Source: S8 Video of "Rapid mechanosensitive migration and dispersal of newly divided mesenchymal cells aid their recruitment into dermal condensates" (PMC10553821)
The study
The authors film embryonic mouse and chicken skin, track mesenchymal cells before and after they divide, and test what influences their division and movement. Some mesenchymal cells gather into dermal condensates, which are precursors of the dermal papilla of the hair follicle.

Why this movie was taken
It is an example of mitoses in the mesenchyme around a dermal condensate. It shows a cultured skin explant from an E13.5 TCF/Lef::H2B-GFP mouse embryo, with no treatment stated. H2B-GFP labels mesenchymal cell nuclei. The colours are not different markers: they code depth (red = closest to the epithelium, green = middle, grey = deepest). Added magenta and cyan dots mark nuclei undergoing mitosis; added magenta and red circles mark the point at which cells divide. Single panel, confocal; frames 10 min apart according to the methods; printed clock 00:00:00 to 05:00:00, read as hours:minutes:seconds. Scale bar 50 µm. The condensate is not labelled in the frames.

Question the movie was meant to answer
How are the nuclei and the cell divisions near a dermal condensate oriented relative to it, if they have any preferred orientation?

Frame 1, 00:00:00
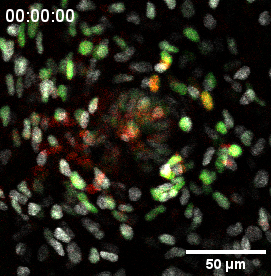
These are dermal mesenchymal cells beneath the embryonic epithelium as hair follicles begin to form. In mouse skin, epithelial placodes send signals, including FGF20, that promote mesenchymal migration into dermal condensates, though whether FGF20 itself acts as an attractant is unsettled. Condensate cells largely leave the cell cycle (PMC6107334), whereas many surrounding cells keep dividing. Because the TCF/Lef reporter drives a stable histone-GFP, nuclear brightness reflects Wnt response accumulated over time, and the labelled chromatin should reveal nuclear shape, rounding and the axis of chromosome separation. The movie probes whether nuclei and divisions near a condensate are aligned toward it, around it or neither.

The cells currently surround a central zone roughly 45 µm wide, where crowded nuclei give a faint, blurred signal. This is probably the condensate site, but the frame cannot exclude an overlying placode or nuclei outside the sampled depth. Around it, separate nuclei are brighter and mostly oval. Their long axes already lean around the zone: nuclei near its margin average about 60° from the line to its center, where random directions would average 45°. Nuclei farther out lean the same way, at about 56°, so the bias is not confined to the margin, and many single nuclei are tilted or round. Reporter levels vary between neighbours, and a bright, tight cluster sits at one edge. No nucleus is yet marked as mitotic; one compact, rounded nucleus beside the central zone could be entering division, but shape alone cannot establish that.

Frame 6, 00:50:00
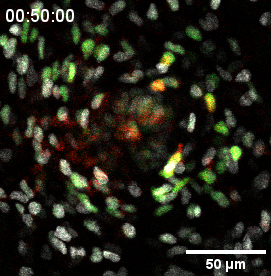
The surrounding mesenchyme is already dividing, and the first visible division follows neither the edge of the presumed condensate nor the line to it. Far outside, a dim nucleus turns granular at 00:10 as its chromatin condenses, and by 00:20 it has split into two bodies about 7 µm apart, roughly 54° from the line to the center. Another distant cell is in mitosis at 00:50: its large oval nucleus has become a bright H-shaped chromatin bar about 10 µm long, lying across the nucleus's former long axis. This could be a metaphase plate seen edge-on, which would predict separation more toward and away from the center, or early anaphase with chromosomes parting along the bar.

Cells at the margin are meanwhile changing shape and shifting locally. The shallowest nucleus turns from pointing inward to lying along the margin, while a neighbour closes in until they touch. In the bright cluster at one edge, two nuclei draw into a tapered file running roughly the same way. Crowding or neighbouring cells and matrix may be shaping them.

The compact nucleus I flagged earlier kept its rounded outline for about 30 minutes, then appeared by 00:40 as a bar about 11 by 4 µm, parallel to the margin, with a dimmer nucleus beside it. Its signal did not intensify, so this is more likely an interphase nucleus seen on its side, or two overlapping nuclei coming apart, than a metaphase plate.

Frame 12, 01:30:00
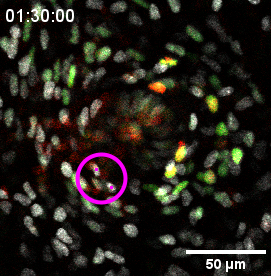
A mesenchymal cell just outside the presumed condensate divides, giving the first marked division axis, which runs mostly around the margin. Its nucleus was already elongated along the margin before mitosis. By 01:10 its chromatin is a compact, ragged plate pointing roughly inward, and by 01:20 two dense chromosome sets lie about 13 µm apart. They reach roughly 15 µm by 01:30, on nearly the same axis, about 72–77° from the line to the center. The daughters then dim and lengthen along that axis, consistent with chromatin decondensing at mitotic exit. In many cells the spindle follows the long axis of the cell, so the earlier elongation may have set this direction, but the cell outline is unlabelled and one division shows no bias.

The distant H-shaped figure was indeed a plate: by 01:00 its chromosomes separate across it into two bodies about 8 µm apart, and 12 µm apart by 01:10, only about 40° from the line to the center. That axis follows the long axis its own nucleus had before mitosis. About 20 µm beyond the opposite margin, a bright nucleus becomes coarse and ragged at 01:20 and by 01:30 has collapsed into a flat plate lying along the margin, which predicts separation toward and away from the center.

On that side too, two nuclei of the tapered file pull apart along the edge without condensing, suggesting local movement. The bar-shaped nucleus beside them widens slightly without dividing, so it was in interphase.

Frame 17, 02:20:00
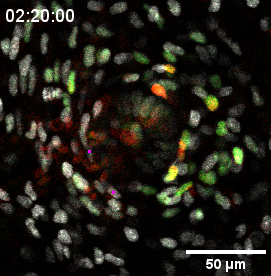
The two marked daughter cells keep separating around the presumed condensate well after mitosis, so the spindle axis is carried into post-mitotic movement. Their spacing changes little until 01:50 (about 17 µm), then reaches about 30 µm by 02:20, too late for anaphase spindle elongation to be the likely cause. Most of this is one daughter, which travels roughly 12 µm along the margin while its sister shifts 3–4 µm. The mobile daughter's nucleus becomes thin and dim and ends up in line with the tail of a long, curved nuclear profile that was there before it arrived, probably reflecting movement through a narrow path between cells or along matrix, though neither is labelled.

On the opposite side, the plate about 20 µm beyond the margin does what it predicted: by 01:40 its chromosomes have separated into two sets about 11 µm apart, only about 25° from the line to the center. An unmarked cell close to the condensate can therefore divide nearly toward it. These daughters also pause, staying 8–10 µm apart to 02:20.

Beyond the margin on the first side, a nucleus that lay along the margin becomes granular, then clumpy and broad by 02:20, with its long side pointing inward. This suggests chromosome condensation; if it is a plate, separation around the condensate should follow, but the cell is unmarked.

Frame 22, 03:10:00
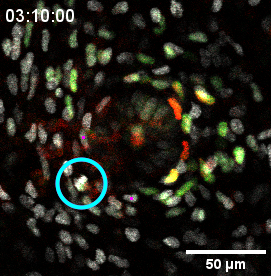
A second mesenchymal cell near the margin enters mitosis, and the clumpy nucleus farther out confirms my prediction by dividing around the presumed condensate. That outer cell's chromatin separates by 02:30 into two dense bodies about 14 µm apart, roughly 73° from the line to the center, and both daughter nuclei are still visible at 03:10. The newly marked nucleus lay along the margin, turned granular by 03:00 as its chromatin condensed, and is now a compact figure probably pointing inward. If this is a metaphase plate, it should also separate around the edge.

The first marked daughters are now about 49 µm apart. The leading one makes one more step of about 8 µm by 02:30 and then settles, while its slower sister takes over, travelling about 12 µm along the margin with a thin nuclear tip leading. The leading daughter's nucleus now overlaps the dim tail of the curved profile, so its identity from 02:30 rests on the authors' marks.

One daughter of the division near the opposite edge also breaks its pause. After 02:30 it leaves its sister, moves about 15 µm inward and thins into line with the margin, so the pair is now about 25 µm apart. A shallow nucleus ahead of it, undivided in this movie, slides along the same edge, so such movement does not require a recent division.

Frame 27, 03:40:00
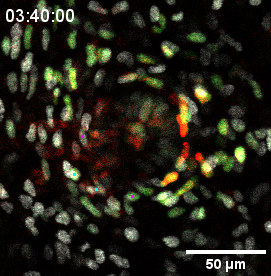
The second marked mesenchymal cell completes chromosome separation around the presumed condensate, as its inward-pointing plate predicted. By 03:20 two compact chromatin masses lie about 13 µm apart, roughly 80° from the line to the center. They hold that spacing until 03:30, then reach about 17 µm by 03:40 as the daughter nuclei dim and spread, probably as chromatin decondenses. The new pair lies between the first two sisters, which stay about 49 µm apart, so both marked divisions have spread progeny along the same arc.

Along the opposite edge, an undivided shallow nucleus slides about 12 µm, nearly closing the gap to the next nucleus. Behind it, the inward-moving daughter of the unmarked division stretches along the edge by 03:30, so a cell born nearly radially can still end up on the circumferential path; it then overlaps other nuclei and I lose it.

Far outside, two unmarked cells divide on different axes. One condenses by 03:20 and by 03:30 leaves a compact bar with its partner just visible at the field edge, about 40° from the line to the center. The other turns granular at 03:30 and at 03:40 probably splits into two bodies about 12 µm apart, one much dimmer, close to 77° from that line. Circumferential orientation is therefore not the rule for every cell.

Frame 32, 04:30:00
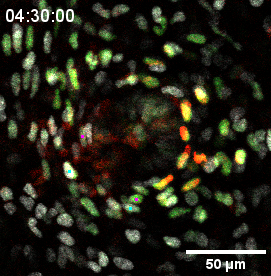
The second pair of daughters now spreads around the presumed condensate as the first pair did, with a delay after mitosis and one sister doing most of the travelling. Their spacing is only about 18 µm at 03:50, then rises with increasing speed to about 45 µm by 04:30. One nucleus covers roughly 25 µm along the margin and its sister less than 5 µm, so this is probably active migration. The final jump passes a neighbour's nucleus, so identity there rests on the authors' marks. The traveller stops beside a daughter of the first division, so the two families now interleave.

An undivided nucleus at the opposite edge slides about 15 µm and turns with the curve, suggesting that a shared guide or constraint, not division itself, sets these paths.

Beyond the margin, an unmarked nucleus apparently splits around 04:00 along an oblique axis, so alignment is not strict. A shallow nucleus becomes ragged at 04:30, its long side pointing roughly inward. If it is a metaphase plate, it should separate around the edge.

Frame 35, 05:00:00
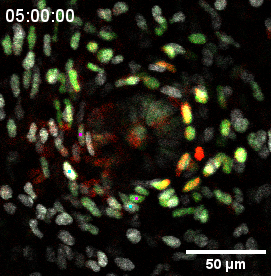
Orientation around the presumed condensate now looks clear in the two marked divisions but is not a rule for the cells around them. About 25 µm beyond the margin, an unmarked mesenchymal cell divides more toward and away from the center than around it. Its clumpy chromatin forms a dense bar by 04:40, then separates by 04:50 into two bodies about 13 µm apart, roughly 35° from the line to the center. This is the second inward-leaning division within about 25 µm of the margin, while a cell slightly farther out divided around the condensate at 02:30, so distance alone does not explain the axes. This nucleus was elongated close to its division line before condensing, which fits a cue from each cell's own shape, though the cell outline is unlabelled.

The four marked daughters largely hold their places, the pairs still about 53 and 44 µm apart, so their spreading has paused. An unmarked nucleus beside one slides roughly 6 µm along the margin. On the opposite edge, a nucleus changes from the shallow to the middle depth code, probably moving away from the epithelium.

The ragged shallow nucleus compacts but does not divide, and its long side now follows the margin, so it either turned or was never a settled metaphase plate.

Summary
Dermal mesenchymal cells surround a crowded, dim zone, probably the condensate, and move largely along its edge, while their divisions are more varied. At 00:00 nuclei at the margin already leaned around the zone, and nuclei farther out did so more weakly. One marked cell, elongated along the margin before mitosis, formed an inward-pointing plate (01:10) and separated its chromosomes around the edge by 01:20–01:30. Its daughters kept separating after mitosis, from about 15 to 49 µm by 03:10, with first one sister and then the other doing most of the travelling. A second marked cell condensed by 03:00–03:10 and divided around the edge at 03:20; its daughters spread to about 45 µm by 04:30, interleaving with the first family. Both pairs then largely paused. On the opposite side an unmarked cell divided nearly toward the center at 01:40; after a pause, its inner daughter moved in and lined up along the edge by 03:30. Undivided nuclei slid along that edge too, so such movement does not require a recent division. Cell elongation, crowding or matrix may supply the guidance, but none is labelled.

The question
The movie answers this partly. Nuclei have a preference: near the margin their long axes average about 60° from the line to the center at 00:00 and 65° at 05:00, where random would be 45°; the difference between those times is too small to call a change, and a weaker lean extends across the field. The two marked divisions, the nearest to the condensate, are mainly circumferential (about 75° at 01:20–01:30, about 80° at 03:20–03:40). The eight unmarked ones are mixed: two circumferential (about 73° at 02:30 and a probable one near 77° at 03:40), one nearly radial (about 25° at 01:40, only 20 µm beyond the margin), and five between about 35° and 55° (00:20, 01:00, 03:30, 04:00, 04:50). All ten together show no strong preference, so the marked pair illustrates an alignment close to the condensate that this movie alone cannot prove. Angles are projected into two dimensions and the condensate is unlabelled, so its center is an estimate.

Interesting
1. Sisters separate in delayed, unequal bursts. In the first pair the moving role switches; in the second, one sister does nearly all the travelling at 03:50–04:30; the unmarked 01:40 pair also waits, then one sister leaves. Another movie of this study shows a pair holding about 12 µm apart for some 40 minutes before passing 50 µm. Migration may restart independently in each daughter after mitosis. I am fairly confident of the pattern, less of the cause, and one jump relies on the authors' marks. Membrane labelling, faster imaging and myosin or Arp2/3 inhibition would test it.

2. Cells with different histories use the same curved edge: daughters born along it, undivided cells, and a daughter born nearly radially that turned onto it. This suggests a shared track or barrier. I am confident in the movement and unsure of the guide. Imaging fibronectin and collagen, or locally ablating matrix or condensate cells, could separate these options.

3. Divisions may follow each cell's own long axis more closely than the condensate. Four nuclei that could be outlined clearly before mitosis, two later dividing around the center and two at about 40° to the line toward it, divided within about 10° of their earlier long axis. In 3D collagen, the long axis of elongated mitotic cells predicts the division axis (PMC4872764). If the condensate aligns the cells around it, aligned divisions would follow. Confidence is low to moderate, since nuclei only stand in for cell shape. Labelling membranes and spindles, then measuring three-dimensional angles against distance from a SOX2-marked condensate, would test this; stretching explants could show whether shape is causal.

